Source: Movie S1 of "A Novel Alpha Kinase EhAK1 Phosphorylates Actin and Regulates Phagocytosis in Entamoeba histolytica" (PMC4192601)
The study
The authors study how this single-celled amoeba takes up human red blood cells (erythrophagocytosis). They ask whether EhAK1, an alpha kinase that also carries an SH3 domain, has a part in it, using antibody staining, GFP-tagged proteins, antisense RNA, mutant proteins and biochemistry.

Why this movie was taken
Most of the staining was done on fixed cells, so a living cell was filmed to follow the protein over time. The amoeba expresses EhAK1 tagged with GFP (green) and is given red blood cells at 37°C. No separate label for the red blood cells is mentioned for this movie. It is a single-panel confocal time-lapse, one image every 3 s; the printed clock runs from 0 to about 39 s. Scale bar 10 µm. The red box marked 2 is an overlay, not a cell structure; it is probably the region where GFP intensity was measured, but the caption does not say so.

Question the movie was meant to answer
Where is GFP-EhAK1 in a living amoeba exposed to red blood cells, and does its distribution change over time?

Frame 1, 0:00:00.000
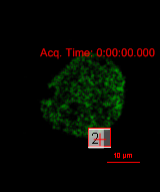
The amoeba here is an *Entamoeba histolytica* trophozoite, a motile predator about 25 µm across that feeds on human red cells. From other work, surface receptors such as the Gal/GalNAc lectin bind the prey, calcium- and lipid-responsive proteins gather beneath the contact, and actin polymerises there, pushing the membrane up into a cup that closes into a phagosome. In fixed cells, the calcium-binding protein EhCaBP1 brings EhAK1 to that contact by binding its kinase domain (PMC4703981), while the SH3 domain holds a subunit of the actin-branching Arp2/3 complex (PMC4672914). The experiment asks whether EhAK1 moves this way in a living cell.

At this moment GFP-EhAK1 is spread through most of the cytoplasm, as expected of a largely soluble pool. It is clearly richer along one flank, where patches just inside the margin reach about twice the mean of the cell interior. That could be real cortical enrichment or cytoplasm with fewer vacuoles. Much of the fine graininess is probably detector noise at low signal, and the darker interior patches are probably vacuoles that exclude the protein. On the opposite side, two cytoplasmic lips border a notch roughly 4–5 µm wide. It could be a cup around an unlabelled red cell or just a fold between protrusions, and its rim shows no clear GFP-EhAK1 concentration yet.

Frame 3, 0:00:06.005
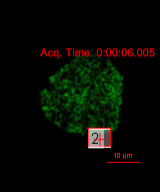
The amoeba is reshaping its surface within seconds, while most GFP-EhAK1 stays in the general cytoplasmic pool. The two lips of the notch draw closer, narrowing its mouth from about 4–5 to roughly 3.5 µm. The lower lip moves most, around 3 µm in 6 s, and the whole notch shifts along the cell edge and becomes shallower. That speed fits actin- and pressure-driven protrusion. It could be a cup tightening on an unlabelled red cell, but a fold filling in as cytoplasm flows forward fits the shallowing better. The lip tips are slightly brighter, though no more than other flecks in the cell, so recruitment there is unproven.

Inside, the dark vacuole-like areas shift and partly fill with signal, probably through cytoplasmic streaming or vacuoles leaving the optical plane. The opposite flank flattens and its enrichment looks broader and less edge-bound, favouring thicker cytoplasm over a stable cortical pool. Near the boxed region, the margin bulges out slightly, possibly a new protrusion.

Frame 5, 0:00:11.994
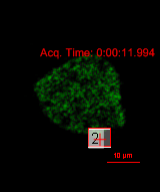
The amoeba has closed the notch and merged its two lips into one blunt, tapered protrusion that reaches about 2 µm further out. The gap narrows first, then disappears within the last 3 s. At 9 s, just before closure, GFP-EhAK1 brightens along the upper lip to nearly twice the interior mean, the strongest patch at the cell edge then, but by 12 s the merged tip is unremarkable. This could be recruitment lasting a few seconds or chance clumping of a weak signal, since it appears strongly in one frame only. No clear, rounded GFP-free compartment of red-cell size remains behind it, so fusion or filling of a fold between pseudopods looks likelier than engulfment; prey outside the optical plane cannot be excluded.

On the opposite side, the bulge near the boxed region broadens outward, then reshapes into a narrow lip as the margin between it and the box draws back and the flank above indents. The lip is somewhat enriched, about 1.6 times the interior mean, but a patch on the flank just above it is stronger, at about 2.2 times. The lip therefore arises next to a stretch of flank that was already rich in kinase at the start. It could be a forming phagocytic cup or an ordinary pseudopod. Most of the kinase remains cytoplasmic.

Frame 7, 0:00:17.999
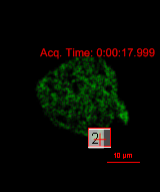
The amoeba is extending the lip near the boxed region into a distinct arm, and GFP-EhAK1 is now most concentrated there. The signal first strengthens along the lip, then peaks at its tip, which becomes the brightest part of the cell at about 2.3 times the interior mean. That is only slightly above the patches seen on the neighbouring flank at 0, 3 and 12 s. The arm advances about 1 µm while the flank above draws inward and a gap opens between arm and cell body, roughly 4 µm across at its mouth. Local recruitment is possible, but so is a shift of kinase-rich flank cytoplasm into the arm. In the same paper's transmitted-light movies, amoebae push out smooth lobes free of granules from a body packed with vesicles, and a soluble protein would look concentrated in such a lobe.

The shape fits one side of a phagocytic cup reaching around an unlabelled red cell, probably pushed by actin polymerisation. A curling pseudopod remains possible, since the body side of the gap shows no matching enrichment. The opposite protrusion retracts slightly and rounds, so the cell's activity is shifting toward the arm. Small GFP-free spaces inside are probably vacuoles, too small for an intact red cell seen at full width. Most kinase stays cytoplasmic.

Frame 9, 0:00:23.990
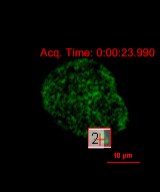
The amoeba is turning the thin arm into a broad lobe as cytoplasm apparently flows in behind it. At first the arm thickens and joins the body more fully; in the last 3 s its outer flank bulges and much of the gap fills with GFP-EhAK1 signal. The tip curves about 1.5 µm further forward, while the opposite end of the cell draws in by nearly 2 µm, consistent with contraction there helping drive flow toward this side.

GFP-EhAK1 remains somewhat enriched at the tip but is less concentrated than at 18 s, so that peak was either brief recruitment or moved partly out of the optical plane. Late in the interval, signal also appears at the outer side of the boxed region, as though the margin there is extending a second lip. A narrow dark cleft separates it from the first. The pair could be a phagocytic cup flanking an unlabelled red cell, but two advancing pseudopods would look similar, and no red-cell-sized compartment is clear yet.

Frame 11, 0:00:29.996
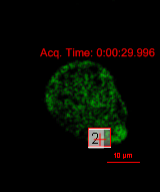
The amoeba drives the arm around the boxed region, then gathers GFP-EhAK1 into a compact knob at its end. Over the first 3 s the tip sweeps forward nearly 3 µm with signal strongest along its outer edge, closing the cleft to the neighbouring signal in the box. Enrichment is already back to about twice the interior mean at 27 s, during this fast advance. Over the next 3 s the tip advances only about 1 µm more but rounds into a knob roughly 5 µm across, now the brightest part of the cell at about 2.6 times the interior mean, clearly above any earlier patch. The rise therefore starts while the arm moves and peaks as it slows.

This is the best case for recruitment, possibly to a phagocytic cup closing on an unlabelled red cell. Yet amoebae in the same paper's transmitted-light movies make smooth, granule-free lobes even where no red cell touches them, and *E. histolytica* is known to bleb as well as extend pseudopods (PMC10217974), so dense cytoplasm without vacuoles could contribute. Just behind the knob, a GFP-poor wedge opens beneath a thin rim along the flank, probably a vacuole or thinner cytoplasm, since it is too narrow for an intact, undeformed red cell. The opposite end draws in by another 1 µm or so, consistent with rear contraction. The dimming at 24 s was therefore a dip, not the end of enrichment.

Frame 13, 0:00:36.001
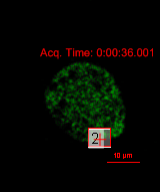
The amoeba is drawing the knob back into its body, and GFP-EhAK1 enrichment there is past its peak. Over the first 3 s the knob keeps its place and stays the brightest part of the cell, but its local signal already drops from about 2.6 to 2.1 times the interior mean. In the next 3 s it withdraws, for a total of roughly 1.5 µm, and narrows, while its local signal falls little further, to about 2 times. The concentration therefore eases before the knob retreats, perhaps because kinase unbinds or disperses, or because the knob partly leaves the optical plane. The later change is mostly loss of size.

The GFP-poor wedge fills with signal and the adjoining flank rounds outward, favouring inflowing cytoplasm over a lasting vacuole. In fixed cells EhAK1 is still present in cups that have just closed but absent from separated phagosomes (PMC4672914), so loss after closure would fit. No red-cell-sized compartment appears behind the knob, however, so a retracting pseudopod, bleb or abandoned cup fits at least as well. Small dark spaces near the opposite flank are probably vacuoles, too small for an intact red cell seen at full width.

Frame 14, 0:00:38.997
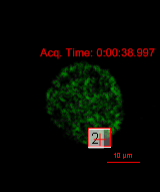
The amoeba absorbs most of what remained of the knob and rounds up, and the GFP-EhAK1-rich region there shrinks. The knob's end withdraws by about another 1 µm, leaving a small patch at the margin at about 1.8 times the interior mean, close to the 1.7 of the brightest stretch of flank above. What disappears is mainly the extent of the bright region, with a smaller drop in its concentration, so the knob is probably being taken back into the body rather than simply emptied of kinase. The outline is now nearly circular, with the margin on the other side of the box pushed out slightly, so cytoplasm is probably redistributing as cortical tension smooths the protrusion away. The optical section of the cell is also about 13% smaller than at 12 s, as expected if the cell is rounding up or shifting relative to the focal plane.

Signal remains visible through the upper outer part of the box, just inside the retreating knob. A GFP-poor area opens beneath the upper flank; its ragged outline suggests grouped vacuoles rather than a new phagosome.

Across the movie, the kinase stays mainly cytoplasmic. It is patchily rich along one flank early on, then gathers for roughly 20 s, with a dip, in one changing protrusion beside that flank. That fits transient recruitment during cup formation, yet without labelled prey or a visible phagosome, completed engulfment is not shown, and the box obscures part of the site.

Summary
The *Entamoeba* trophozoite feeds by reshaping its cortex. From other work, prey binding triggers actin polymerisation that pushes membrane into a phagocytic cup, and EhCaBP1 brings EhAK1 there (PMC4703981). Here GFP-EhAK1 forms a mainly cytoplasmic pool throughout, excluded from small spaces that are probably vacuoles. From the start it is patchily richer along one flank, up to about twice the interior mean. From 0 to 12 s the cell closes a notch on the opposite side, with only a brief brightening of one lip at 9 s. By 12 s it pushes out a thin lip beside the rich flank. At 18 s this is an arm whose tip is the brightest part of the cell, about 2.3 times the interior mean. By 24 s it has broadened and the enrichment dips, while the opposite end retracts. Enrichment recovers by 27 s and peaks at 30 s, at about 2.6 times, in a knob about 5 µm across. It eases by 33 s, then the knob withdraws and the cell rounds up by 39 s. This resembles cup formation, but a pseudopod or bleb that extends and collapses fits too. Completed engulfment is not shown.

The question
The movie answers this partly. GFP-EhAK1 is mostly cytoplasmic, and its distribution does change: flank patches come first, then one protrusion is richest at 18 s and more strongly at 30 to 33 s, and by 39 s only a small patch remains, no richer than the early flank. The frames at 0, 12, 18, 30 and 39 s show this sequence best. Only the 30 s knob clearly exceeds the early flank patches. The movie does not show that red-cell contact causes it, because the prey is invisible, no red-cell-sized compartment appears, and the box obscures part of the site. Transient recruitment to a phagocytic cup is plausible, but without a volume marker, vacuole-free cytoplasm or focal movement could contribute. The paper's transmitted-light movies show smooth, granule-free lobes on vesicle-packed amoebae, including where no red cell touches them. This is also a single cell.

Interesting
1. The enriched arm grows beside a flank that was already rich in GFP-EhAK1, while the closing notch brightens only briefly. Pre-existing kinase may mark where a protrusion will form, or both places may simply have fewer vacuoles. Confidence is moderate for the sequence, low for the cause. Test with labelled red cells and a co-expressed soluble red fluorescent protein, comparing ratios at contacting and free protrusions.

2. Enrichment peaks at 18 s, dips by 24 s, is back at 27 s while the arm advances fast, and peaks again at 30 s as it slows. This could mean two rounds of recruitment, dilution by vacuole-filled cytoplasm flowing in, or a protrusion moving through the optical plane. Confidence is low. Fast volumetric imaging with an actin reporter would separate these. Lowering EhCaBP1 would test recruitment, since it binds the kinase domain; an SH3 mutant would instead test coupling to Arp2/3 (PMC4672914).

3. The opposite end draws in by roughly 3 µm between 12 and 30 s, then largely stops as the knob withdraws. Rear contraction may drive cytoplasm into the arm, although drift could mimic this, and the cell's optical section also shrinks by about 13% from 12 to 39 s, so rounding or a focal shift may contribute. Confidence is low to moderate. Test with a myosin II reporter and inhibition of contractility.

